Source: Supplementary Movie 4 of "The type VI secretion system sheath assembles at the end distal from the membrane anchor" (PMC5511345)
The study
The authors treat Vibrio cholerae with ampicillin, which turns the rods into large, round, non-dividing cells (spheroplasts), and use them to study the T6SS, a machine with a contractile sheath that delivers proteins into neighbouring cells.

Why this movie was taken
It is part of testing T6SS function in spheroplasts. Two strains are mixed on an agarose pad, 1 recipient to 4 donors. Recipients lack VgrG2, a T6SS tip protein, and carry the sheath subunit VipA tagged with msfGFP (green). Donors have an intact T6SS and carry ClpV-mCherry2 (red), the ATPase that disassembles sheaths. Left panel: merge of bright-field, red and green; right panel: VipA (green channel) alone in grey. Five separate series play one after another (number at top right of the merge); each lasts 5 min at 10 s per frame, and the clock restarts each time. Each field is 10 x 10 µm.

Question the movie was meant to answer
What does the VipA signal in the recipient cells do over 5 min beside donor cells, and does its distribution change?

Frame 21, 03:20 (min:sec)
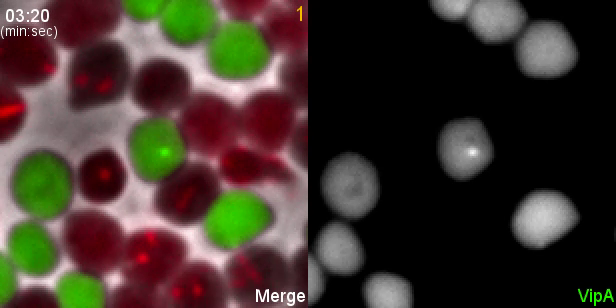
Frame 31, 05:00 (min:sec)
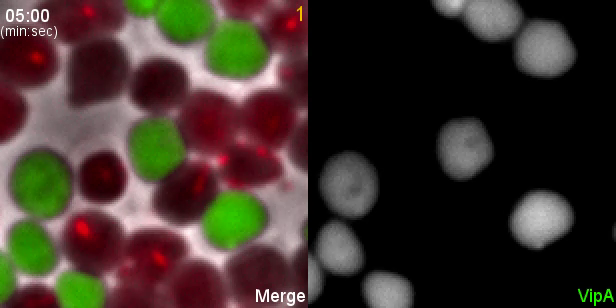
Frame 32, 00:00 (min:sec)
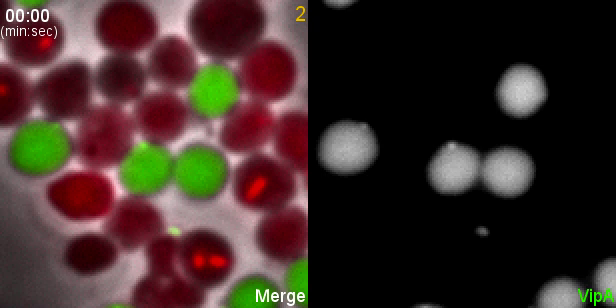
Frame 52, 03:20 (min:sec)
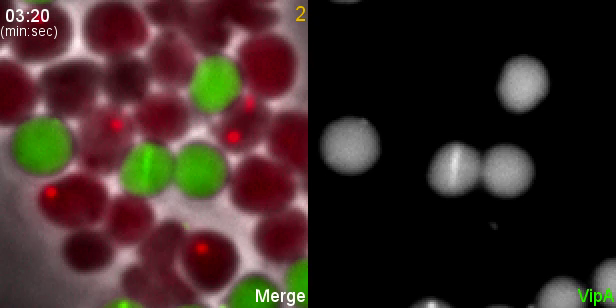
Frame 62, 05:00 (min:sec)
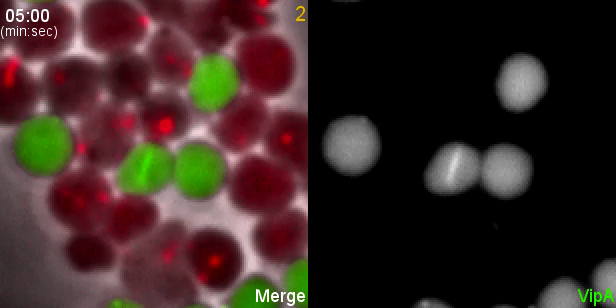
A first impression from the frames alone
Recipient spheroplasts without VgrG2 convert soluble VipA into cell-spanning sheaths, and some contract and clear them. Seen: diffuse VipA becomes a rod growing from the membrane (frames 4-9, 47-52, 71-73, 132-137). Some rods shorten, brighten and vanish (series 1, series 3, and the neighbour cell of series 4). Known: VgrG2 is needed to start a sheath, and rods can reuse injected T6SS proteins. Inference: donors delivered VgrG2 into the recipient cytosol, so spheroplast T6SS can probably cross a full envelope and supply working parts. Most recipients never respond, so productive delivery seems rare.

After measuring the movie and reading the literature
Neighbours supply a missing part; sheaths form
In hand-picked fields, 8 of 25 round cholera cells lacking one tip protein of their molecular harpoon held harpoon sheaths beside harpoon-firing donor cells (7 were seen to form), which is what the authors made this movie to show.

The type VI secretion system is a harpoon: a sheath grows from the membrane, contracts, drives a tipped tube into a neighbour, and is dismantled by ClpV. Recipients here lack the tip protein VgrG2 but carry green sheath subunits, so any sheath needs a tip from elsewhere.

The decisive controls cannot be rerun: no movie of recipients alone or beside inactive donors was supplied, so cause rests on the authors' counts. What can be checked holds. Of 25 recipients clear of the frame edge, 8 have a rod and 7 are seen to build it; 17 show none. A shape detector calls rods for many frames in seven of the eight, misses the one short rod, and makes one single-frame false call among rod-free objects. In series 3 the rod reaches about 1.7 µm within 20 s of first appearing, waits, shortens and vanishes; its 38-59 nm/s is close to the paper's 38-55 nm/s. Shortening with loss is clear in three of eight: series 1, series 3 and a series 4 cell.

Some measurements pull the other way. Rods shorten to 59-75%, not the paper's 48.7%. The small series 5 rod brightens without measured shortening. The soluble pool visibly changes in only two of five cells measured, and one cell's total signal rises 14%. The first reader's list also needs repair: one series 4 rod predates filming, another is not cell-spanning, and the series 1 cell builds two rods.

The interpretation is right but is the authors' own. The legend says VgrG2 reaches recipient cytosol. The text reports one assembly per 15 recipients in 5 min, none in 3,500 recipients alone, and no fusion in about 10,000 cells. Fig. 2c shows rod-free recipients beside sheath-negative donors and Fig. 2d plots none detected, N = 2,000 per mixture. Two checks proposed by the reader were therefore done. VgrG2-negative donors and recipients lacking Hcp or PAAR were not found in the passages read, so VgrG2 as the delivered part stays an inference, though a strong one. Rarity is the paper's result; 8 of 25 here is an enriched sample and cannot show it.

Beyond the text, one recipient started two rods within 10 s; this too is visible in Fig. 2c. With one chosen cell and donors firing constantly, two separate hits remain possible. I rate the finding real, correctly explained and already in the source paper.

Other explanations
(1) Spontaneous or VgrG2-independent sheaths: about 1%; against, 0 of 3,500 recipients alone and none in 2,000 beside inactive donors; this movie alone could not exclude it. (2) Cell fusion: under 1%; 0 of about 10,000. (3) Uptake of VgrG2 from lysed donors: about 1%; sheath-negative donors should still make VgrG2 (inference from genotype) yet none was seen. (4) Another delivered component bypasses VgrG2 loss: about 2%; only a VgrG2-negative donor would settle it. (5) Static VipA aggregates: rejected for growing rods; likely for long-lived edge spots in series 3-5, and possible for the one series 4 rod whose start is not filmed. (6) Focus, bleaching or display effect: rejected for the 7 growing rods, open for the end of the series 4 middle rod.

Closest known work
Nearest opened: PMC5511345, the source itself: same movie, same result, same explanation, with the count and two of the controls the first reader asked for. Left as new: essentially nothing; the paired start in 1 of 8 cells is visible in its Fig. 2c but not discussed in the passages read. Its reference 29 (Vettiger & Basler 2016 by the strain table) reports the assay in rods according to the source; not found by search and not opened. PMC7545191 (opened): states that contraction delivers the Hcp tube and VgrG-PAAR spike out of or into a recipient; studies sheath initiation and termination mutants, no recipient complementation in passages read. PMC8262886 (opened): only its reference list matched.

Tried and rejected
Rate from this movie: rejected, 8 of 25 versus 1 in 15 shows selection. Contrast metric as a stand-alone rod test: rejected, high in rod-free cells with edge spots or touching neighbours (series 3 cell 1; series 5 cells 2, 5, 6). Pool depletion in every cell: not found, 2 of 5. Pairing donor ClpV flashes with starts: donors flash too often to assign cause. Relay between recipients (series 3 and 4 rods start near recipient contacts): earlier history not filmed and donors nearby. Unusually long extended state: no claim, since a T6SS-positive spheroplast in Movie 2 also seems to keep a long rod for minutes. Fixed-box trace of the series 4 spot: dropped, box included the rod.

